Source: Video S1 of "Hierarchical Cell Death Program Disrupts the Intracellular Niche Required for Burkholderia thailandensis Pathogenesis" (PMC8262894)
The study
The authors infect mouse bone marrow-derived macrophages, wild-type or lacking components of programmed cell death pathways (pyroptosis, apoptosis, necroptosis), with the intracellular bacterium Burkholderia thailandensis, and test what these pathways do during infection in cells and in mice.

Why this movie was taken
It is the wild-type recording, to be compared with a matching movie of knockout macrophages. The genotype comes from the caption; it is not printed in the frames. Bacteria were added at 5 per cell and spun onto the cells; the cells were later washed and kept in kanamycin to restrict bacteria outside cells. Single panel: grey transmitted-light image of the cell layer, with a solid red analysis mask over nuclei positive for propidium iodide, a dye that enters cells whose membrane is no longer intact. Bacteria are not marked. One image per hour (IncuCyte S3), printed clock 0 h to 1 d. Field 0.88 x 0.65 mm, scale bar 200 µm.

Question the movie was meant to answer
Do infected wild-type macrophages become propidium iodide-positive over a day, when and where in the field, and does the appearance of the cells change?

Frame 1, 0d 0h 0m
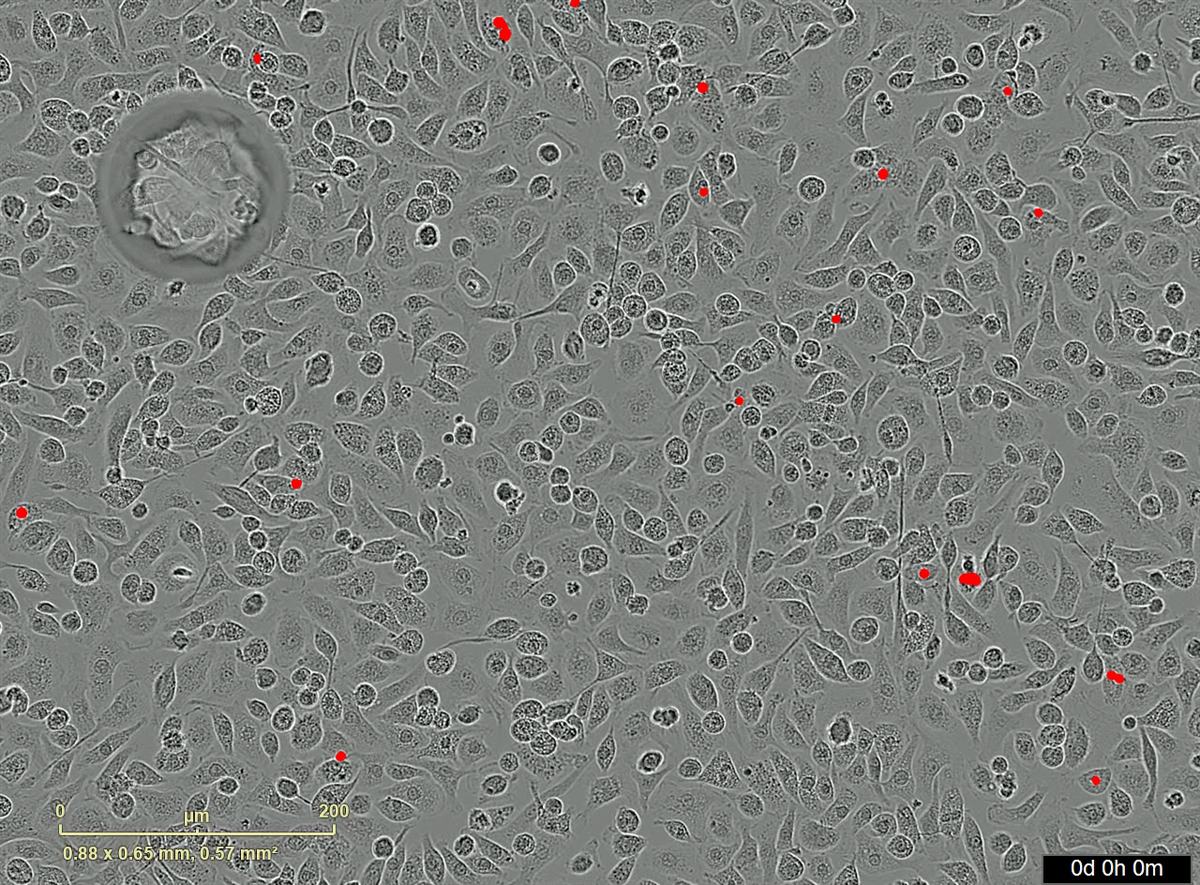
These are primary mouse macrophages, phagocytes that engulf bacteria and also guard their own cytosol. In other work, *B. thailandensis* escapes the phagosome, moves on actin and uses a type VI secretion system to fuse host cells into multinucleated giant cells. Macrophages counter by detecting its flagellin and type III secretion parts through NAIP/NLRC4, and its cytosolic LPS through caspase-11. These routes lead to gasdermin D pores and lysis, removing the bacterium's niche; apoptotic caspases can act as backup. Wild-type cells have all these routes, so the movie tests whether and when infection costs them their membrane barrier. Propidium iodide reports that loss but cannot tell pyroptosis from necroptosis or late apoptosis.

At clock zero the layer is almost entirely intact. Among many hundreds of macrophages, only about sixteen spots are propidium iodide-positive, scattered without a focus, and several lie against granular, apparently intact neighbours. They are probably cells lost during culture, spinning or washing, some perhaps being engulfed, although very early infection deaths cannot be excluded. The living cells are mixed, some spread or spindle-shaped with thin processes, others round and less spread, with crisp outlines and granular cytoplasm. No giant cells are obvious. Bacteria are unmarked, so which cells are infected is unknown.

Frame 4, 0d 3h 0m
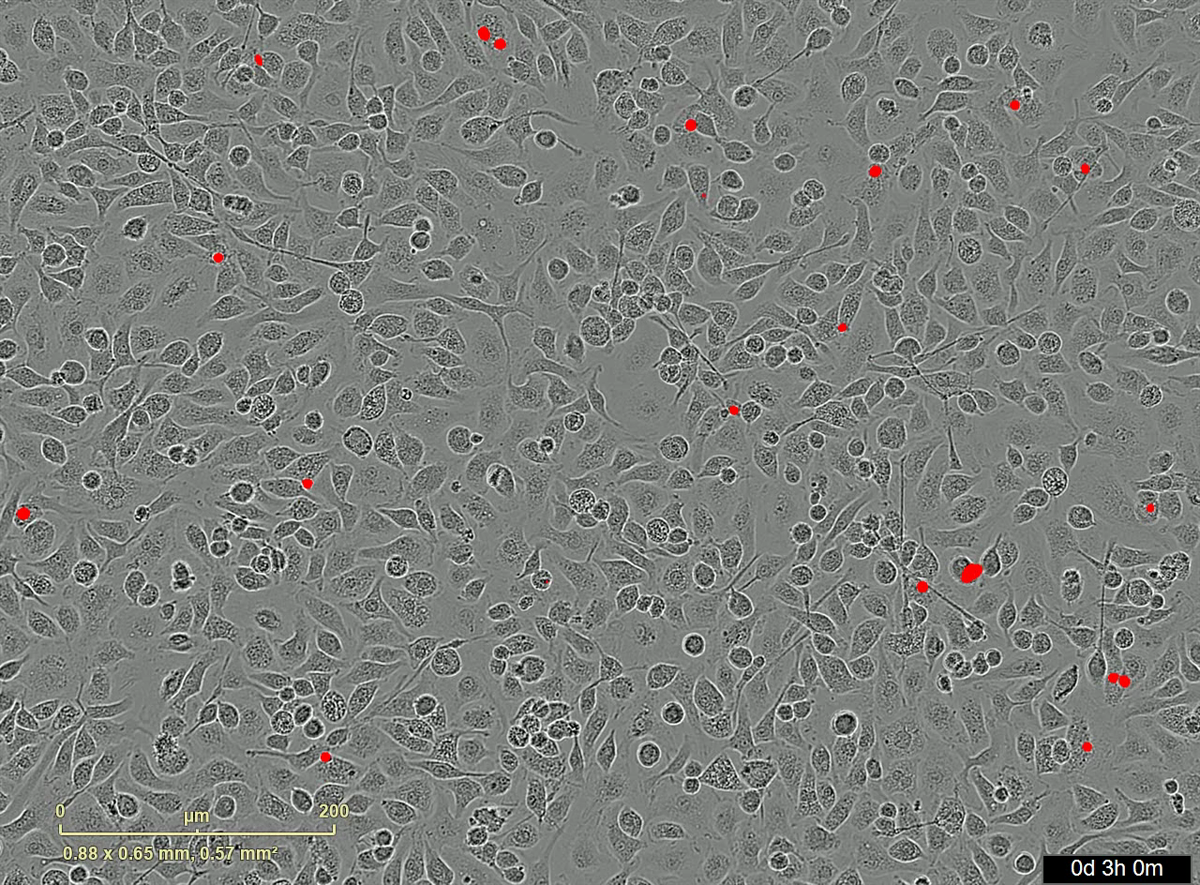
The macrophages are holding their membrane barrier. Over three hours the propidium iodide-positive population hardly grows, and most of it consists of the same nuclei seen at the start. Only two clear additions appear: one near the right edge by 1 h, and one among spread cells on the left between 2 and 3 h. One earlier nucleus has shrunk almost to nothing. Several persisting nuclei shift along with granular living neighbours, which strengthens the idea that macrophages are holding or engulfing old corpses. The shrinking signal could be a corpse being digested, though falling below the mask threshold would look the same.

The living cells remain mixed in shape, keep changing position and extending processes, and show no clear giant cells. Widespread lysis therefore has not begun. Bacteria may still be few inside cells or not yet in the cytosol, and caspase-11 probably needs hours of priming. But NAIP/NLRC4 can act fast in other infections, so this quiet also suggests that few cells have yet received a strong enough signal.

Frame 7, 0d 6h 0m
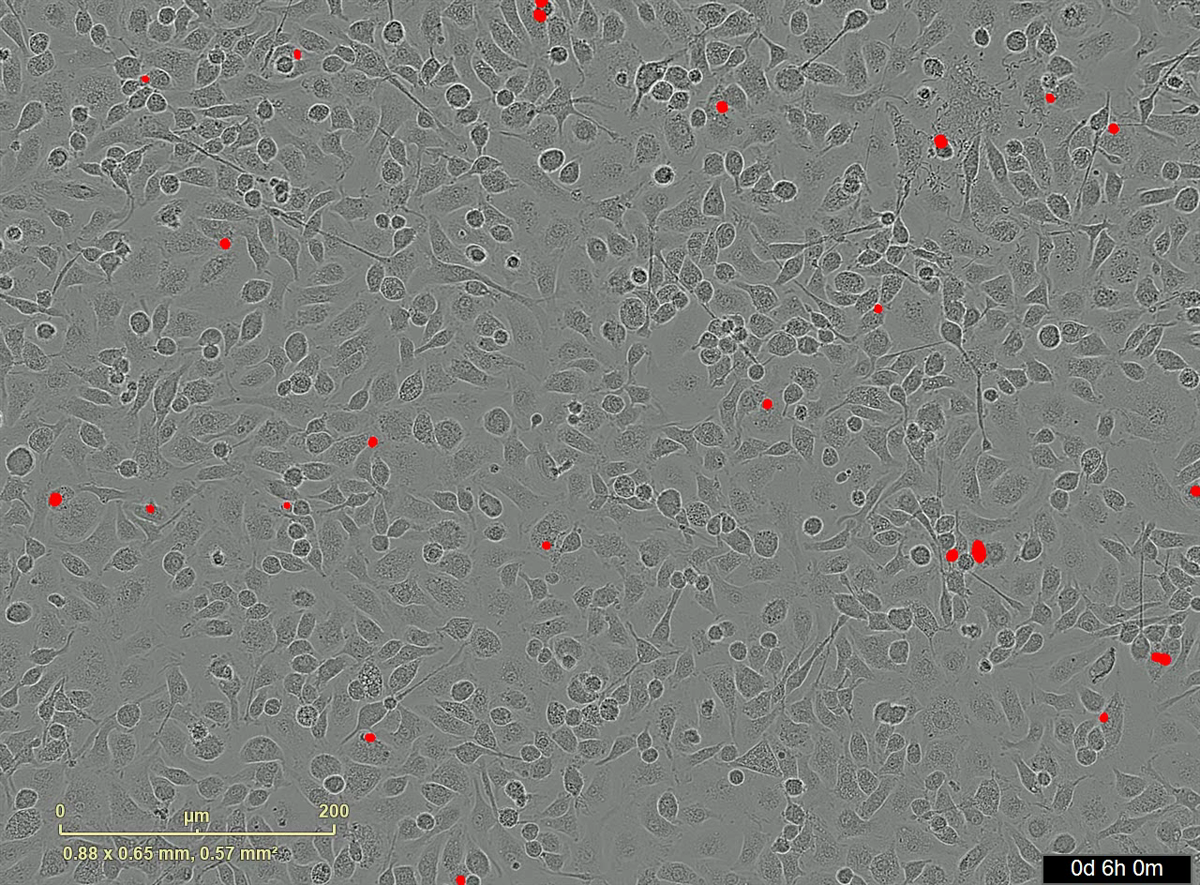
The macrophages still hold their membrane barrier at 6 h, but the first local sign of infection appears in the upper right of the layer. A grainy sheet lies there over an area several cells wide, where cell outlines are hard to follow, and wavy strings of short dark rods, some tens of µm long, wind between nearby macrophages. The strings look like chains of dividing bacteria, so *B. thailandensis*, though unlabelled, is probably directly visible, multiplying inside and perhaps outside the cells. The sheet is probably infected neighbours starting to fuse; debris from a broken cell remains possible. The matching knockout recording shows a similar sheet at 6 h, suggesting that its start does not depend on the missing death pathways.

One propidium iodide-positive nucleus beside the patch was already positive at 3 h, so it does not mark fresh lysis. Elsewhere only about four nuclei newly take up dye or grow from a faint trace, well apart on the left and centre. If the patch is bacterial growth, replication is locally outrunning lytic defence, perhaps because few nearby macrophages have yet opened gasdermin pores.

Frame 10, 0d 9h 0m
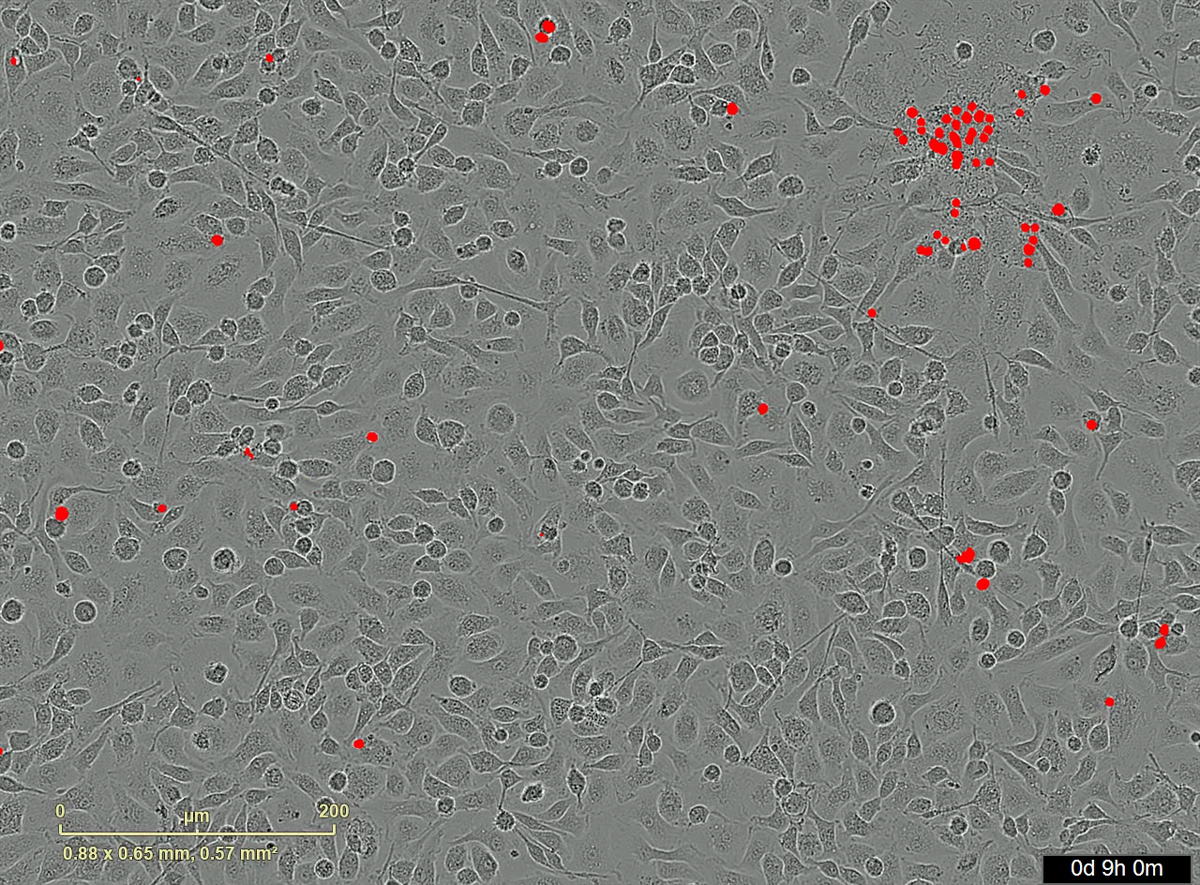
The macrophages in the upper-right focus now lose their membrane barrier, abruptly and together. At 7 h the grainy sheet is about 100 µm wide, and round nuclei lie in it without cell borders between them while nearly all still exclude propidium iodide. By 8 h about 25 to 30 nuclei in its core are positive, only 8-9 µm apart, and few join there by 9 h. Borderless nuclei before lysis, then joint dye entry, fit a multinucleated giant cell whose shared membrane failed, although near-simultaneous lysis of separate infected cells remains possible. In other infected macrophages, dye-mixing showed fusion preceding lysis [PMC7082077]. A single broken cell's debris is now unlikely.

Strings of dark rods, probably bacteria, lie between macrophages above and beside the focus at 8-9 h, so spread may already reach beyond the lysed core. Smaller groups just below become positive between 7 and 9 h, suggesting stepwise local spread. Gasdermin D pores could cause this lysis, but propidium iodide cannot show which pathway acted. Most of the remaining layer stays intact, with only scattered positives, so death follows the focus instead of striking all exposed cells.

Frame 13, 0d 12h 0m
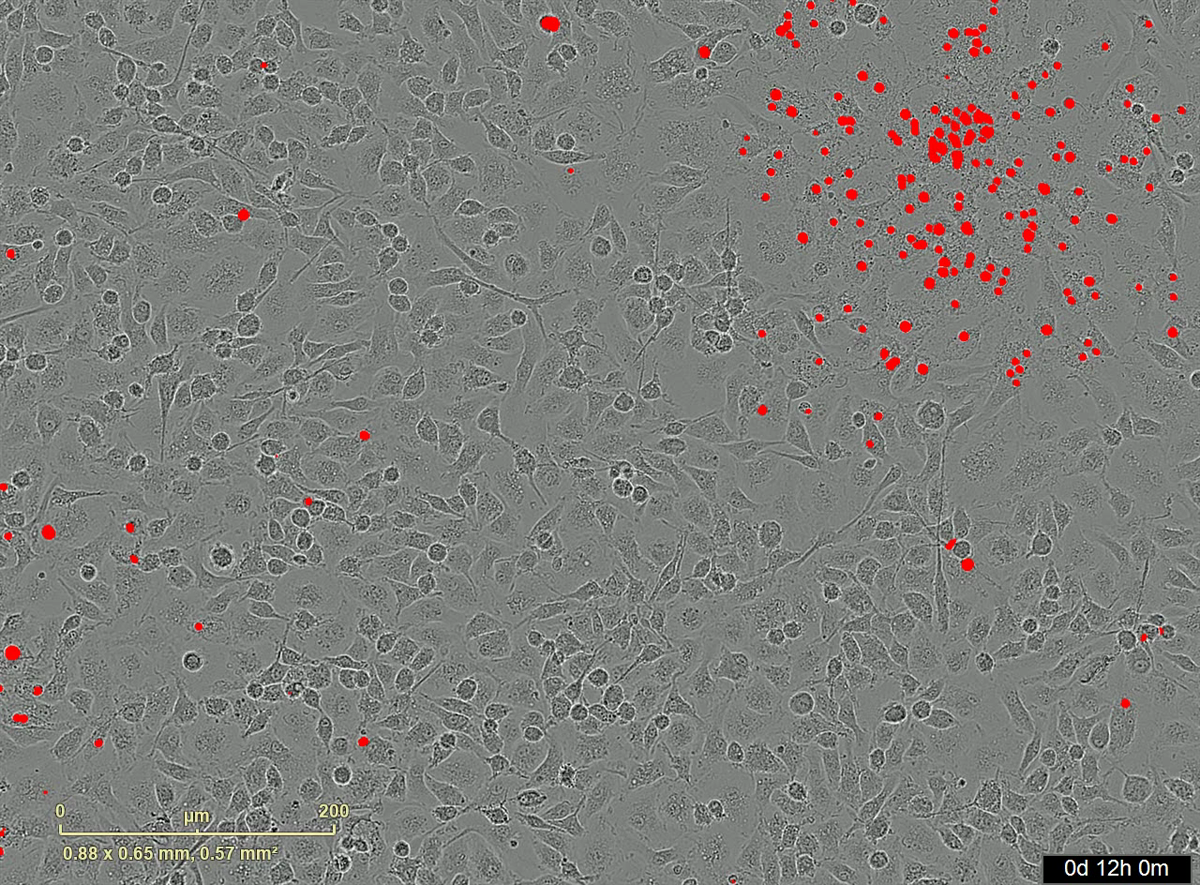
The upper-right focus is now an expanding zone of lysis. Propidium iodide-positive nuclei there rise from about 45 to well over 100, and the edge of death moves outward hour by hour, roughly 25-35 µm per hour toward the field centre, or one to two macrophage widths. Positive nuclei stay put as flat, grainy remnants, while macrophages just ahead often look spread, granular and faintly outlined before admitting dye. That order suggests infection or injury precedes membrane failure, so at this focus lysis follows spread without yet containing it.

Most outer nuclei are spaced like separate cells, with a few tight groups. Fusion therefore probably explains the packed core better than the whole margin, where individual lysis now seems common. Bacteria may pass directly between neighbours or escape from lysed cells before kanamycin acts; toxic signals from dying cells are another possibility.

Between 10 and 12 h, new positives also gather at the lower left edge, perhaps a second focus entering view. The macrophages between the two regions remain largely intact.

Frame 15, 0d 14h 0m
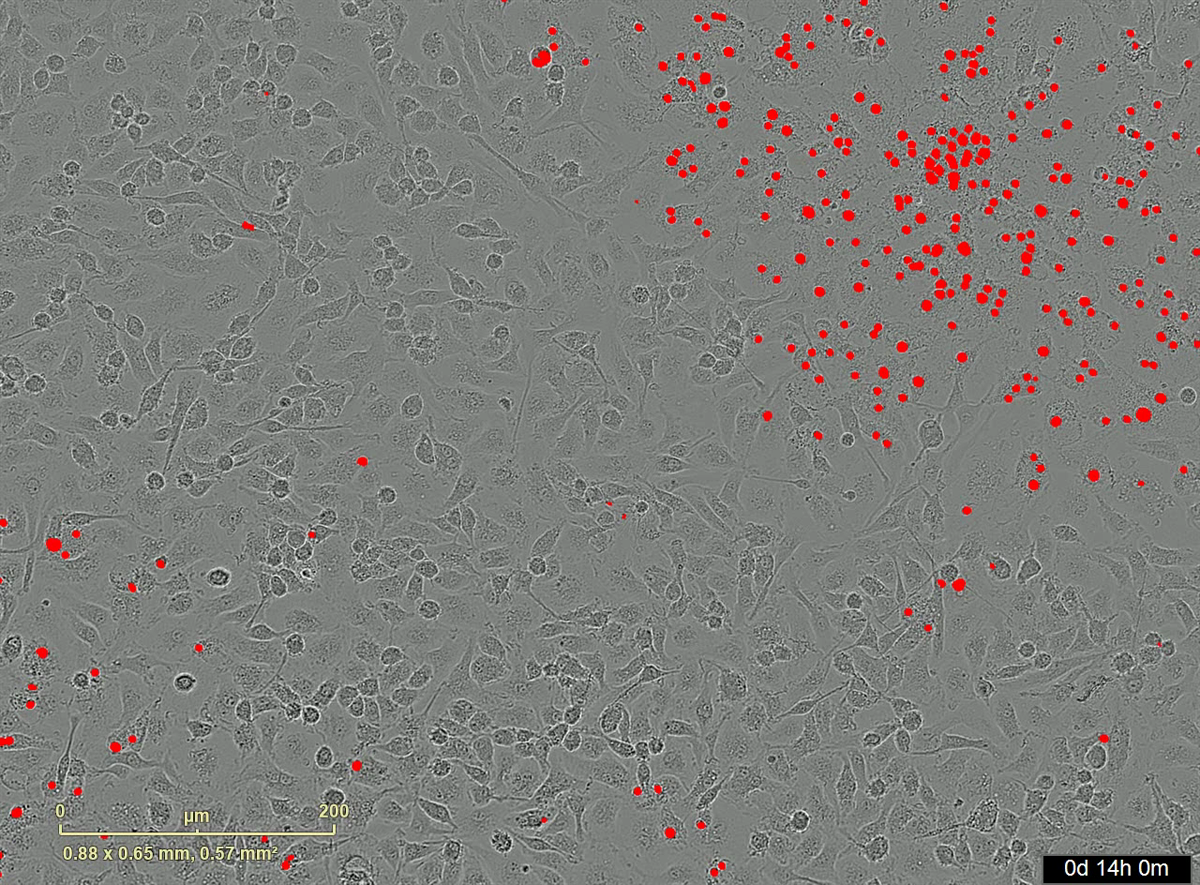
The main focus keeps recruiting macrophages into lysis without slowing. Its propidium iodide-positive nuclei rise to roughly 200, while the nuclei of the old core stay packed and in place. The leading edge advances about 30-40 µm per hour but in steps: groups toward the upper centre and along the lower margin take up dye mostly by 13 h, whereas those at the lower right follow mainly by 14 h. Some lower-right macrophages were already flat and granular while excluding dye, strengthening the order of spread first and membrane failure later. Three positive nuclei sit in one rounded granular outline, suggesting a small fused cell, though separate neighbours could look alike. The strings of rods seen around the focus at 9 h are now hard to find among the remnants, even in the sharp 13 h image, so visible bacterial growth between cells has not kept pace with lysis.

A large rounded macrophage still excludes dye beside the dead zone, so contact alone does not guarantee immediate lysis. Positives also increase at the lower left and appear at the bottom centre and right of centre, among intact cells. These may be younger foci seeded separately, but none yet shows a packed core.

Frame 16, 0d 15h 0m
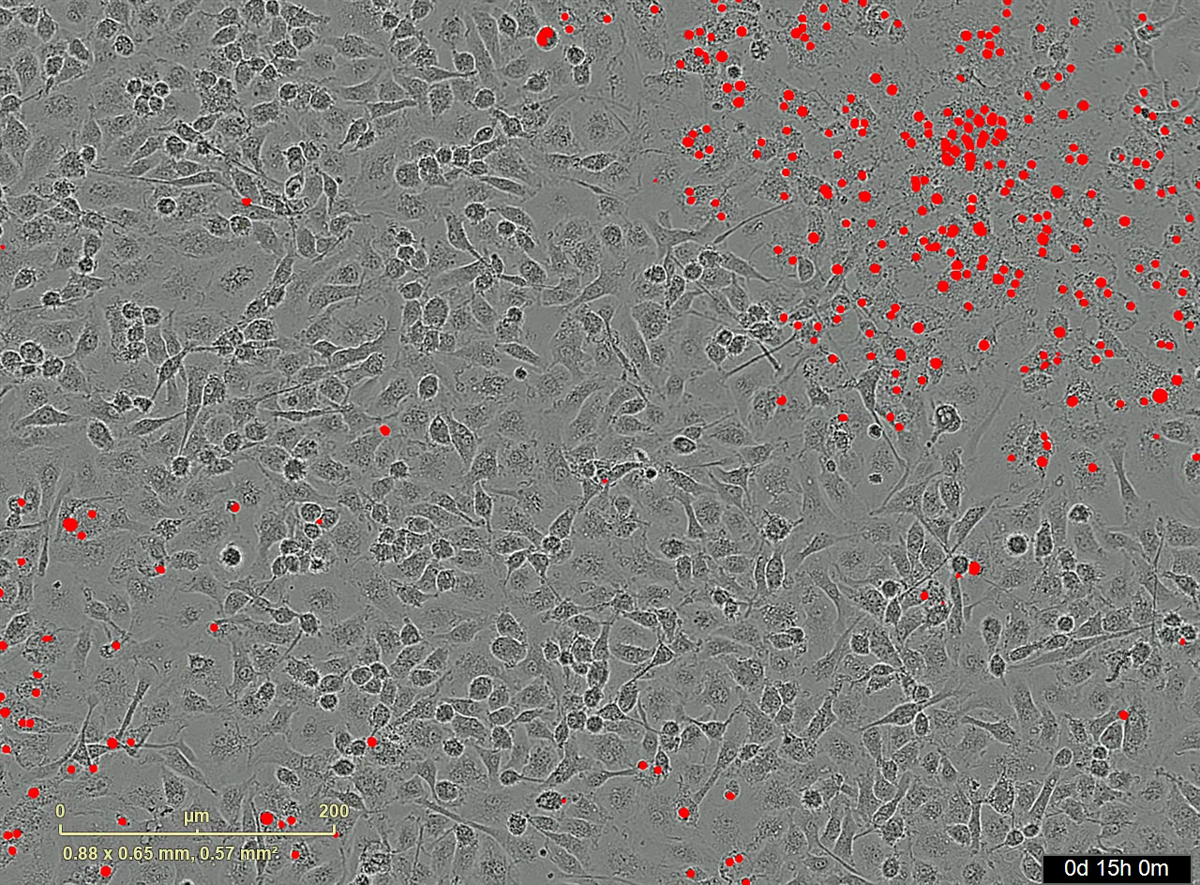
The main focus pauses this hour: after allowing for field drift, nearly every propidium iodide-positive nucleus matches one seen at 14 h, so few macrophages newly lose their membrane barrier. One clear addition, at the lower right, is a flat, granular cell that excluded dye an hour ago beside three positive nuclei, again placing spreading before membrane failure. Since the front advances in steps, the next infected neighbours may simply not have reached lysis yet; containment cannot be claimed from one hour.

Living macrophages at the left and lower margins now send long processes in among the corpses, perhaps probing or clearing debris, which could also expose them to bacteria. The large rounded macrophage beside the dead zone still excludes dye but now shows large clear compartments, possibly vacuoles or engulfed material. The sharper image exaggerates graininess everywhere.

Positives rise modestly at the lower left, partly because drift brings cells into view, while the group right of centre does not grow, weakening the case for a young focus there.

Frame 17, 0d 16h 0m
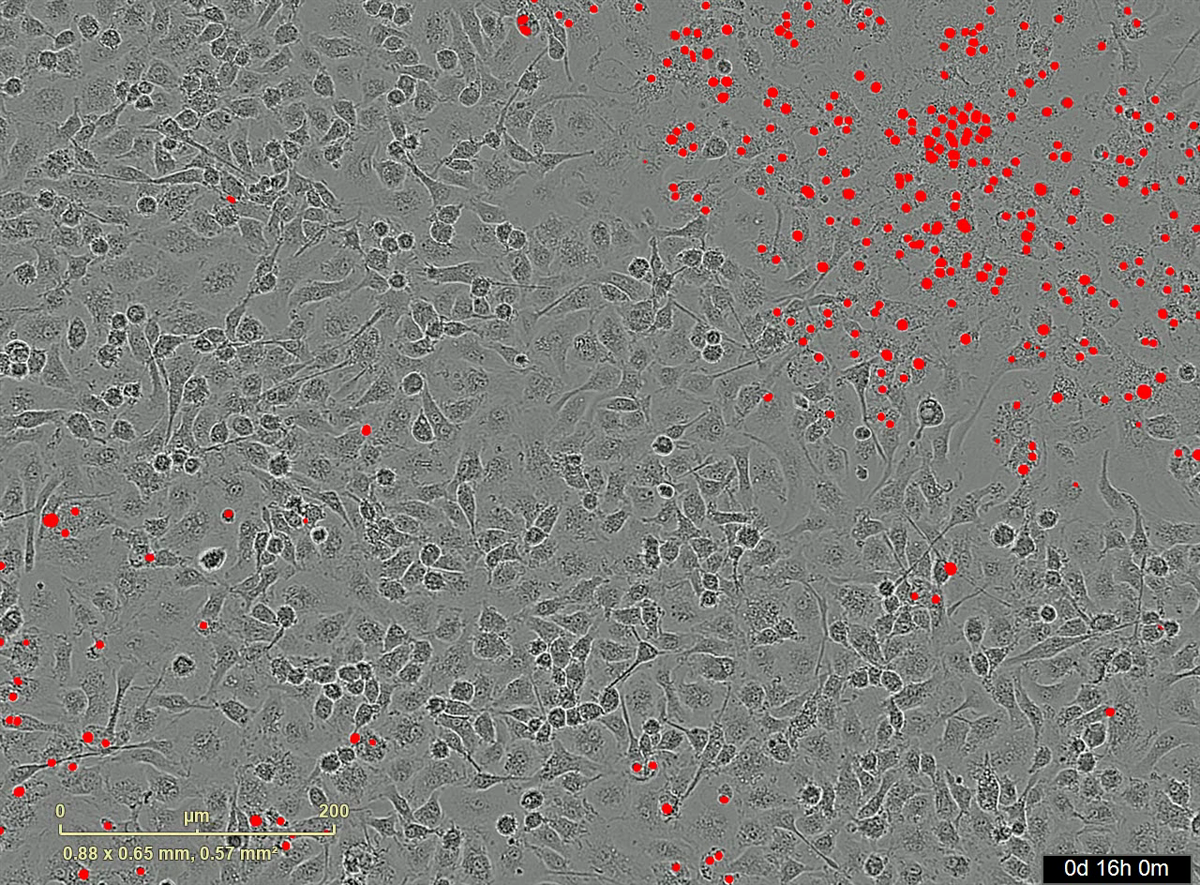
The main focus stays nearly stalled for a second hour. Once drift is allowed for, its packed core and most outer propidium iodide-positive nuclei match those at 15 h, with perhaps one addition at the upper-left margin and one beside the granular remnants at the lower right. Two quiet hours make a real slowing more plausible, perhaps because few intact infected cells touch the dead zone or because gasdermin lysis has removed the bacteria's niche. A silent phase of replication in neighbours would look the same.

Living macrophages continue to enter the dead area from the left. At the lower margin, one spread macrophage now clearly reaches a small group of corpses, and several nuclei nearby give smaller signals. Corpse clearance or DNA breakdown could explain this, although shape and focus also affect the mask. The large vacuolated macrophage still excludes dye.

The lower-left and bottom-centre groups gain only isolated nuclei, and drift carries some out of view, so neither yet behaves like the first focus.

